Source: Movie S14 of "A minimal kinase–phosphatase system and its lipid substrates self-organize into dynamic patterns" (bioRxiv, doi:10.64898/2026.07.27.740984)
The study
The authors put two purified Legionella pneumophila enzymes, the PI 3-kinase MavQ and the PI 3-phosphatase SidP, on flat supported lipid bilayers on glass, with buffer above, and film how proteins and lipids are distributed over time. There are no cells.

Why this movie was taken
It is a control for the lipid-tracking experiments. The bilayer is 94.9% DOPC, 5% PI (the kinase's substrate) and 0.1% TopFluor TMR PC, a fluorescent lipid that neither enzyme modifies. The solution holds 20 nM MavQ (25% of it mEGFP-tagged) and 2 µM SidP (not labelled here); ATP was added just before imaging. Left panel, orange: MavQ. Right panel, blue: TMR PC in the same field. Spinning disk confocal; the printed clock runs from 0 to 180 min over 91 frames, so about 2 min per frame. Scale bar 50 µm. Identification rests on the caption and the TMR PC label; another movie uses the same label with 1% PI.

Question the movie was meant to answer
How are MavQ and a non-substrate lipid distributed on the membrane over time, and is there any relation between the two?

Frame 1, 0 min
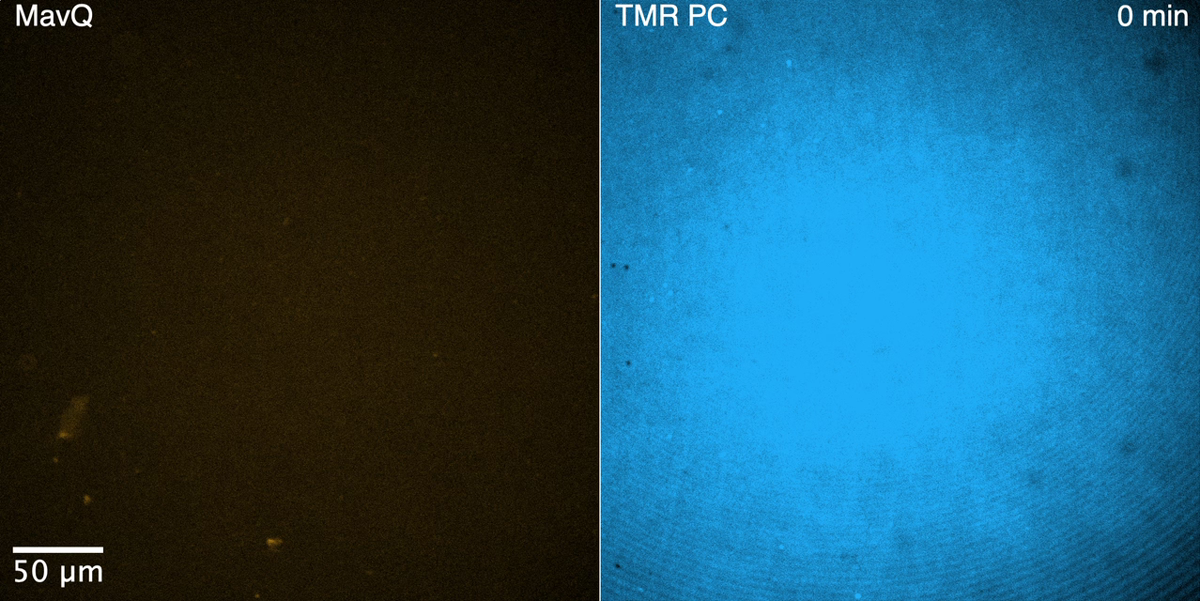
This is a two-enzyme lipid cycle rebuilt on a flat, fluid membrane. MavQ uses ATP to phosphorylate PI to PI3P, and SidP removes that phosphate, so the lipid can cycle for as long as ATP lasts. In earlier work in host cells, this pair spontaneously formed travelling waves on the ER. The usual explanation is that MavQ is recruited by its own product, a positive feedback that SidP opposes. Here the enzymes can exchange between buffer and bilayer while the lipids diffuse sideways. TMR PC is a substrate for neither enzyme, so if its distribution comes to follow MavQ, the cause must be something other than its own conversion, such as crowding, exclusion, a change in the membrane or optical crosstalk.

At 0 min the system is unpatterned. MavQ gives only a weak, nearly even signal, so little has accumulated on the membrane, though bound and dissolved protein cannot be separated here. The few bright specks and one elongated patch are probably aggregates or membrane debris. TMR PC covers the field, consistent with a continuous bilayer; its bright centre most likely reflects uneven illumination, and display saturation there could hide small lipid differences. PI3P and SidP are not visible, so their state can only be inferred.

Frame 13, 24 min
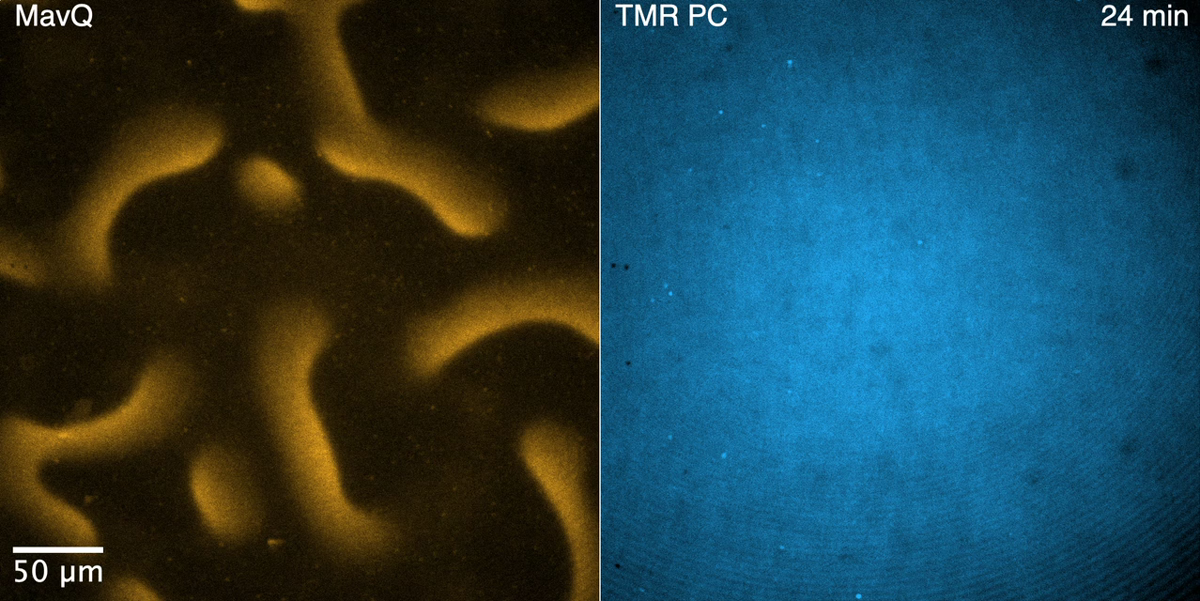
MavQ has broken the uniform state and organised into travelling waves. After a lag with only scattered specks at 4 min, MavQ gathers as a diffuse, cloudy haze at 6 min and as separate broad patches by 8. Some are already hollowing; by 12 min the centres of patches have emptied while MavQ spreads outward, forming a joined network that breaks into separate, brighter bands by 16 min.

The clearing interiors put the sharp edge at the rear and the diffuse edge in front. From 20 to 24 min the bands advance diffuse edge first, typically at 4–5 µm/min and up to about 6. A graded rise fits PI3P-driven recruitment spreading into bare membrane; the abrupt rear suggests a delayed shut-off, probably SidP overtaking the kinase or local PI depletion, neither visible here.

TMR PC looks even by eye, but once uneven illumination is divided out it dips beneath MavQ: by about 1% as patches form and 2.5–3% under the bands of 16–24 min. The non-substrate lipid is therefore weakly depleted where MavQ is dense, probably by crowding; bleed-through would brighten it instead. Its earlier overall dimming precedes the pattern, so that part is likelier bleaching or focus.

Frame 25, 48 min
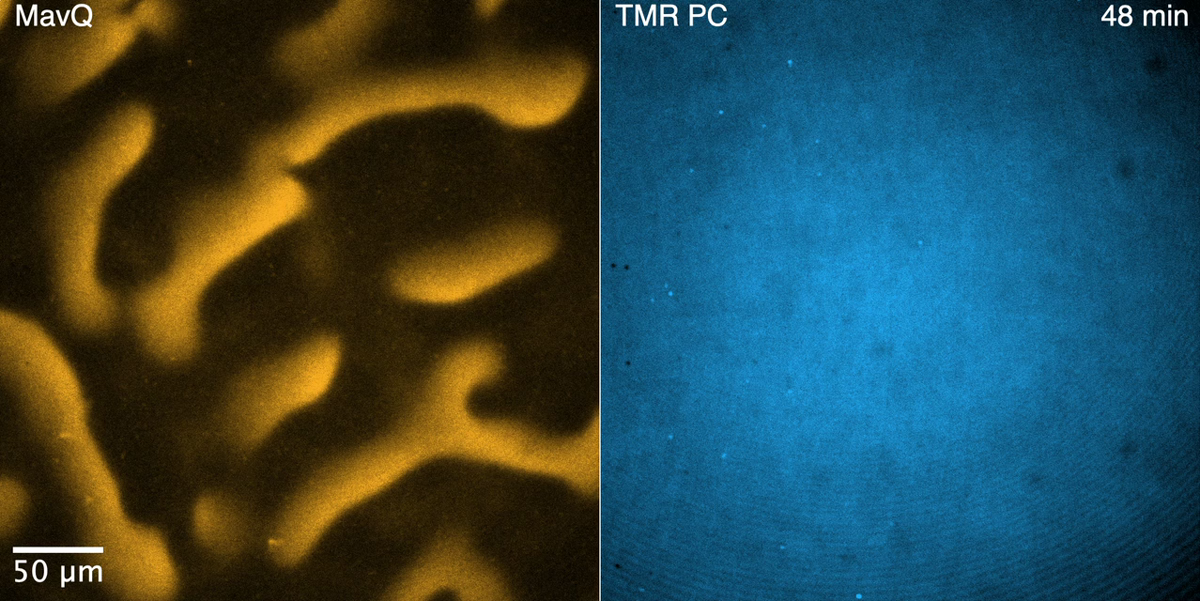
MavQ waves keep crossing the membrane and now re-enter ground they had already cleared, as expected of an excitable or oscillatory cycle rather than a single conversion sweep. The long arc advances with its graded edge leading and abrupt edge trailing, slowing from roughly 6 to 4 µm/min, and by 48 min its sharp rear has almost pinched it in two. In its wake, the curling end of another band spreads diffusely by 36 min, hollows by 40 and has broken into segments by 42; one then follows the arc. The cleared membrane has therefore recovered, probably because SidP regenerated PI and lateral diffusion helped replenish it.

Where waves meet at 28–32 min and again near 40, they merge, pinch and break up rather than crossing intact, consistent with a refractory zone behind each front. MavQ bands also brighten, suggesting more bound kinase per wave, though the cause is unclear.

TMR PC depletion deepens with these brighter bands, to about 3.5–4% after illumination correction. The dips keep step with MavQ to within a frame and recover behind it, and no rim of piled-up lipid precedes the front, so local exclusion by dense protein fits better than ploughing.

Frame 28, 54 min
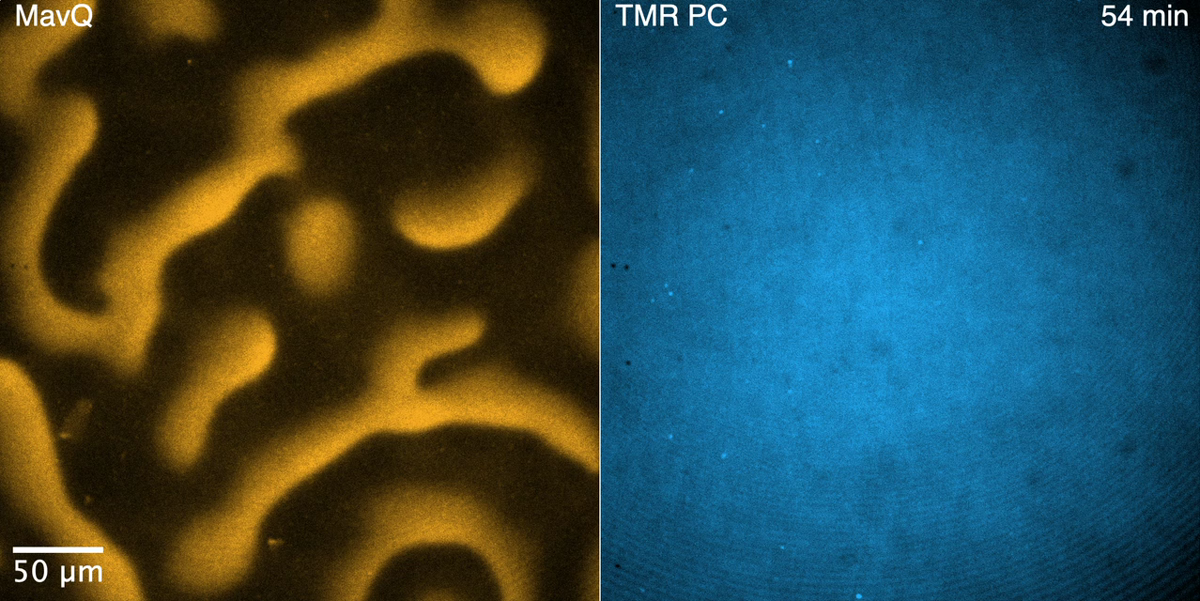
MavQ waves are joining at their free ends while new activity appears in their wake, so the membrane is still excitable. Two neighbouring bands fuse at their lower ends by 50 min, and the long arc, nearly cut through at 48, rejoins across its own pinch. By 54 min they form one continuous, winding front. Collisions therefore need not break waves: ends travelling side by side can bridge, probably because PI3P spreading from each recruits MavQ into the recovered gap.

Behind this front, a faint MavQ haze at 48 min becomes a tuft at the junction, then a separate oval patch that brightens by 54. Another wave, already hollow, follows the long forked band. This fits PI recovering within minutes, although PI itself is unseen. The bands still advance graded edge first, at roughly 3–5 µm/min, without further clear slowing.

TMR PC shows the winding front and forked band as faint dark tracks, about 4% below cleared membrane once illumination is removed. The new patch is only beginning to lose lipid signal, consistent with depletion following MavQ density.

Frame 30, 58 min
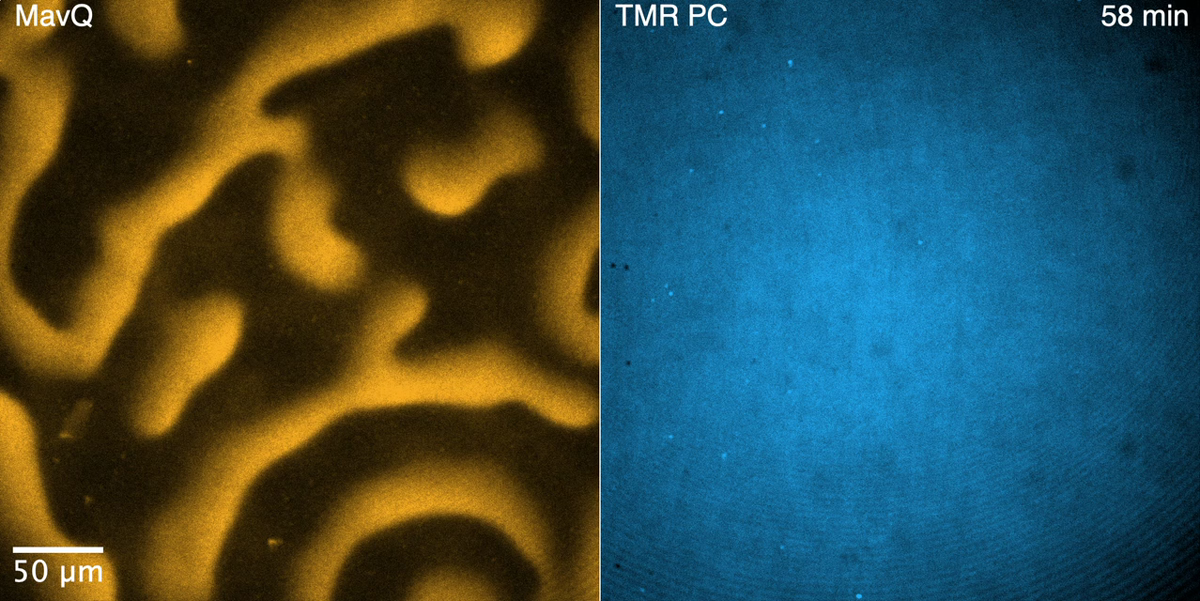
MavQ activity keeps renewing behind existing fronts, and it now returns to the same place, the mark of a target-like pattern. Inside the hollow arc that follows the forked band, a new MavQ patch appears by 58 min, making three nested waves. The arc's rear advances at nearly 4 µm/min and trails the outer rear by roughly 60 µm, suggesting a repeat time near 16 min; successive MavQ peaks at fixed points there come 14–18 min apart. That centre has probably regained enough PI to refire, though a local defect or a wave from outside the field could also seed it.

The oval patch does not become a ring: MavQ clears from one flank, leaving a curved band that links back to the winding front. Uneven recovery around the patch probably lets it spread on one side while the other shuts off. Another patch, at the field's edge, hollows. The forked band's side branch swings and its free end draws back.

TMR PC carries a faint negative copy of this: after illumination correction the forked band and nested arc are darker arcs, a few percent below the membrane between them, and the lipid signal dips where the oval patch has matured.

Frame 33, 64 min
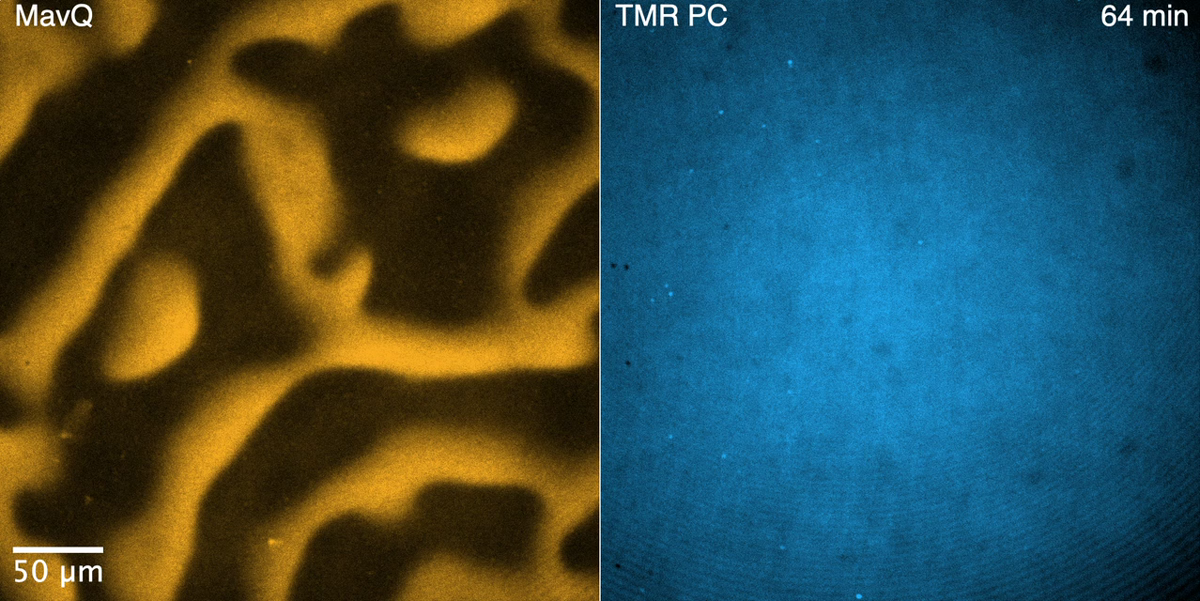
MavQ waves are knitting into a connected network, and part of one front has reversed. The curved band left by the oval patch fuses with the forked band's side branch by 60 min, and the rim of the hollow patch at the field's edge joins the forked band by 62. Its main rear still advances, at roughly 2–3 µm/min.

At the first junction, MavQ then spreads back across the curved band's recently cleared flank. The sharp notch there fills by about 14 µm in 4 min, behind a diffuse edge, shrinking the cleared pocket beside the side branch's hooked tip. Recovery can evidently be quick and local, probably because PI diffuses in while PI3P from the surviving band recruits kinase. The hook resembles a nascent spiral tip, but no rotation has been seen.

Inside the nested arc, the innermost patch broadens and the arc's smooth rear becomes scalloped as MavQ bulges backward, so the target pattern is losing its symmetry. TMR PC remains about 4% lower under the MavQ network after illumination correction, so the lipid is weakly depleted across joined bands as well as single waves.

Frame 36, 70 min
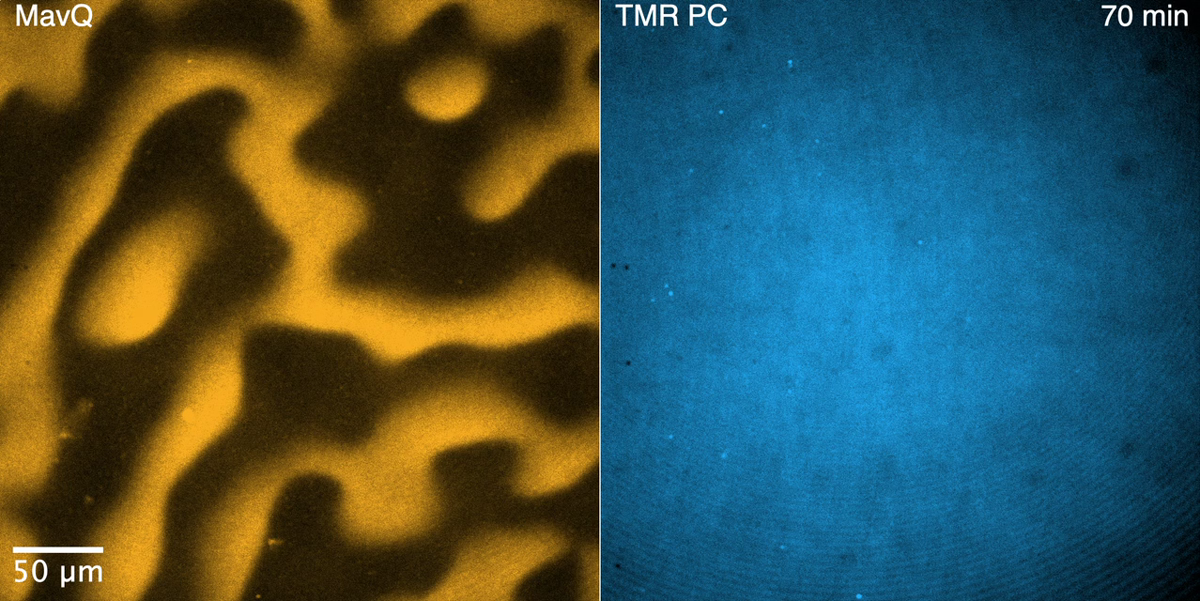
MavQ's network is being remodelled by bridging and breaking together. The cleared pocket beside the hooked tip fills by 66 min, so the possible spiral tip noted earlier is absorbed without turning. MavQ also bridges the recovered gap above the side branch, while the link between the edge patch's rim and the forked band, formed at 62 min, thins, breaks by 68, and leaves a retreating free end.

The forked band's rear has become uneven. It cuts into the junction at very roughly 5 µm/min, slowing to about 3, leaving only a faint bridge to the lower arm, but nearly stalls along the horizontal arm, where MavQ bulges backward. Inside the nested arc, a similar bulge splits the cleared space into two bays. Probably SidP shut-off dominates where PI is depleted, while kinase feedback holds or re-invades recovered membrane; neither PI nor SidP is visible.

Isolated patches also diverge: one shrinks, another extends diffusely. TMR PC again dips by about 4% beneath the bands once illumination is divided out, so the lipid remains weakly excluded as the network is rebuilt.

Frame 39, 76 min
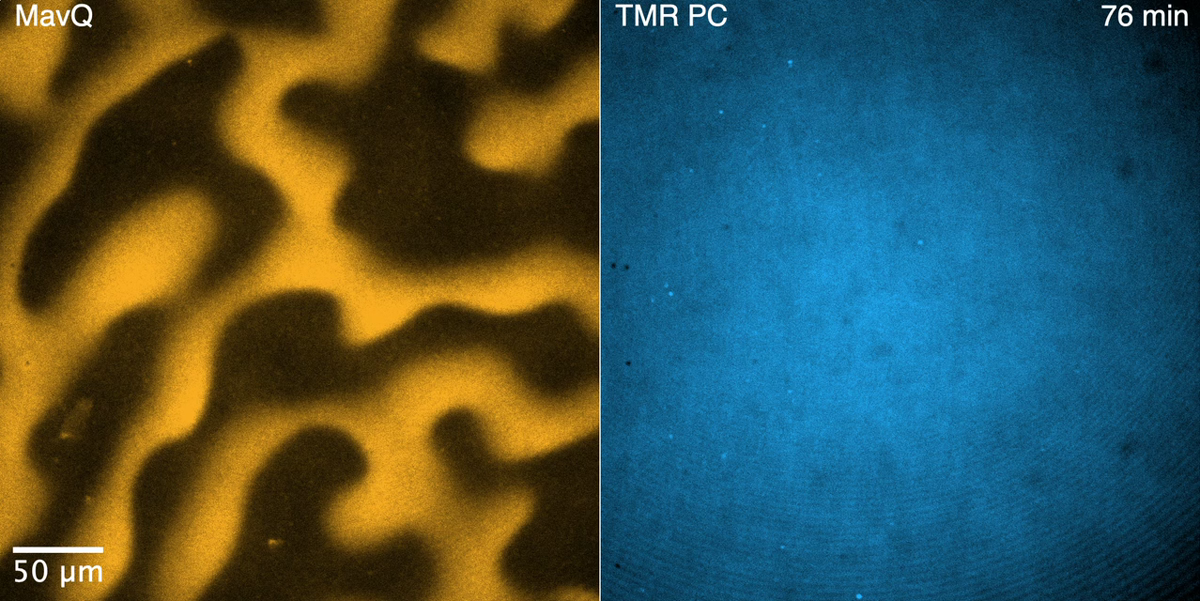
MavQ is again re-invading recovered membrane faster in some places than shut-off clears it in others. The oval patch beside the forked band, sharp-ended at 70 min, softens at that end and joins the outer band, closing the cleared channel between them by 76 min. The faint bridge to the forked band's lower arm does not break; it fills and broadens as its diffuse edge spreads ahead of a rear still advancing at roughly 3 µm/min. Probably PI has recovered there and PI3P from both sides recruits kinase.

Elsewhere shut-off gains: a clearing tip cuts into the long band's crest at about 5 µm/min, leaving a thin neck. The horizontal arm's backward bulge stays nearly fixed as the rear recedes on either side, sharpening into a tooth. The shrinking isolated patch drifts and merges with a neighbouring band rather than disappearing alone.

TMR PC is still about 4% lower beneath MavQ after illumination correction. Its dip is too shallow to see by eye, so bulk lipid is thinned out under the bands rather than expelled.

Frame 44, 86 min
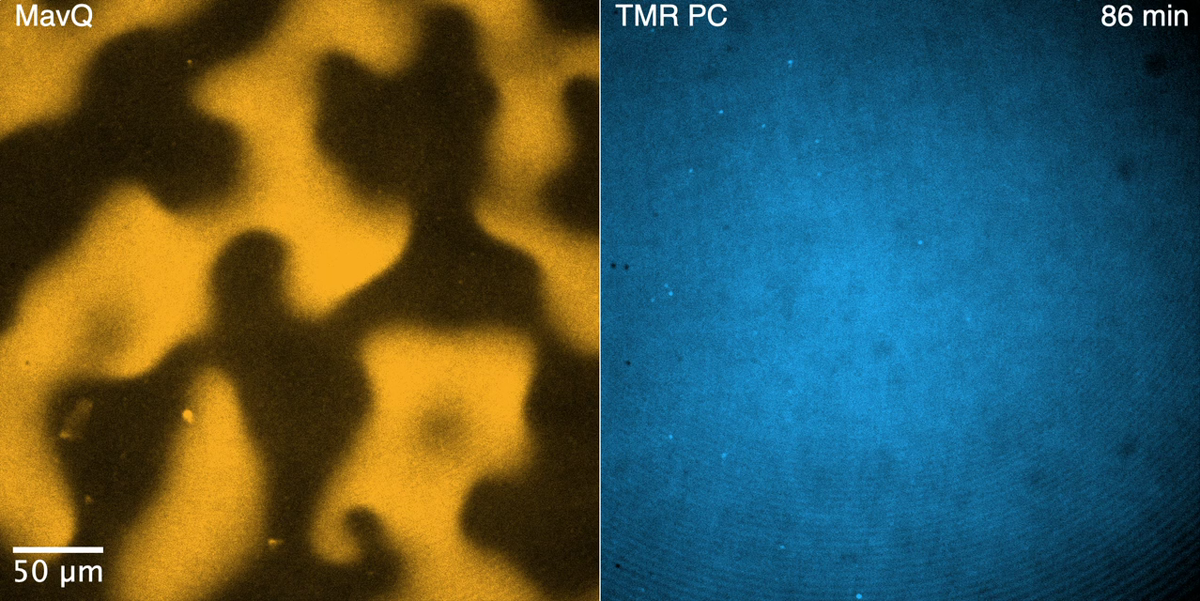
MavQ's network breaks into broader islands in this interval, as shut-off severs thin links while kinase activity fills enclosed gaps. The crest neck is cut by 78 min, when the nested arc also splits; the forked band's lower arm is severed by 80. Along the horizontal arm, the abrupt rear catches up with a diffuse front that barely advances. The arm snaps near 84 min and the gap reaches roughly 40 µm by 86. A front probably stalls where PI has not recovered, leaving SidP to clear the thin strip behind it.

The opposite happens inside the islands. One cleared pocket is sealed off by 80 min and reduced to a faint dip by 86, and the pocket beside the outer band closes similarly. PI3P and recruited MavQ probably spread in from all sides once PI has recovered. A new hooked end curls around a small clearing near the lower edge, without visible rotation so far.

TMR PC is about 4% lower under the islands than between them after illumination correction. The sealed pocket still stands out at 86 min as a slightly brighter lipid spot within its darker island, so depletion follows MavQ even at this small scale.

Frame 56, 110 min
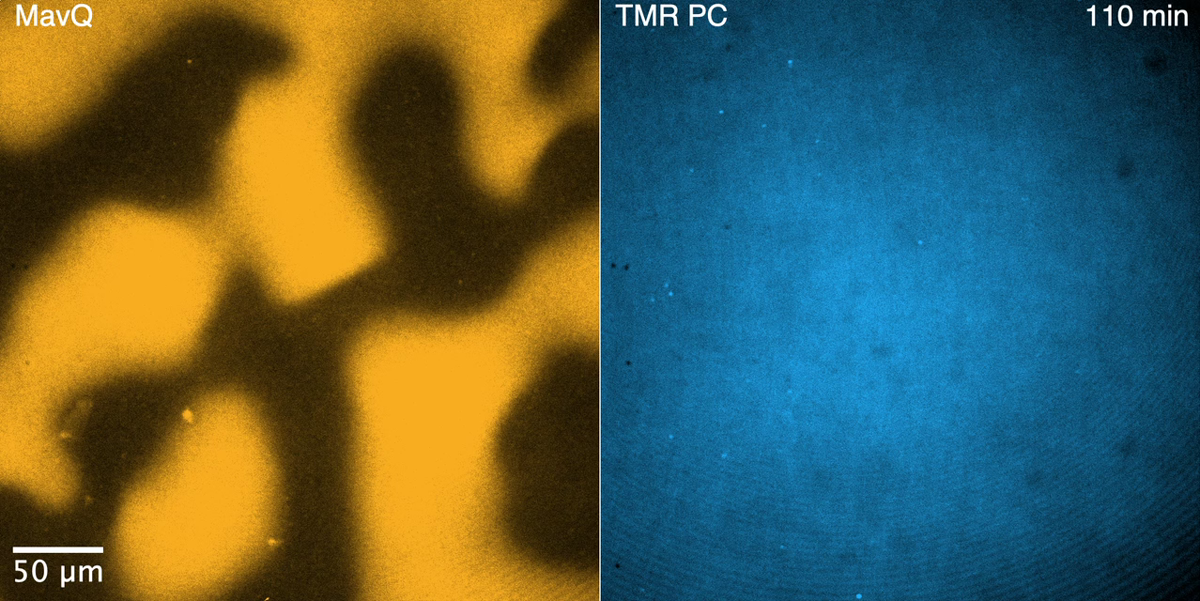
MavQ is shifting from travelling waves toward broad, slowly reshaping domains. Clearing no longer sweeps through their interiors: the remaining dips fill by 90–94 min, although display saturation may flatten what is left. The lower block's left and upper edges mostly shift only about 10 µm in 24 min, typical edges slow to about 1 µm/min, and several cleared areas stay empty throughout, longer than the earlier repeat of about 16 min.

The edges still work locally. The central domain's abrupt flank turns diffuse by 98–102 min, while its rounded, diffuse end sharpens into a straight edge by 106–110, so kinase-led growth and SidP-led clearing probably alternate along one boundary. Clearing cuts the right-hand link by 102 min, at very roughly 2 µm/min. It also severs the central domain from the left one, but MavQ re-forms a hazy bridge there by 110. The hooked end is absorbed without rotating.

Near-balanced fronts could explain the slowing; changing ATP/ADP or bound MavQ are possible causes, neither tested here. TMR PC is about 4.5% lower within these domains after illumination correction, and falls where the sealed pocket fills. Extra time deepens the depletion only slightly, as expected of a local balance between protein crowding and diffusion.

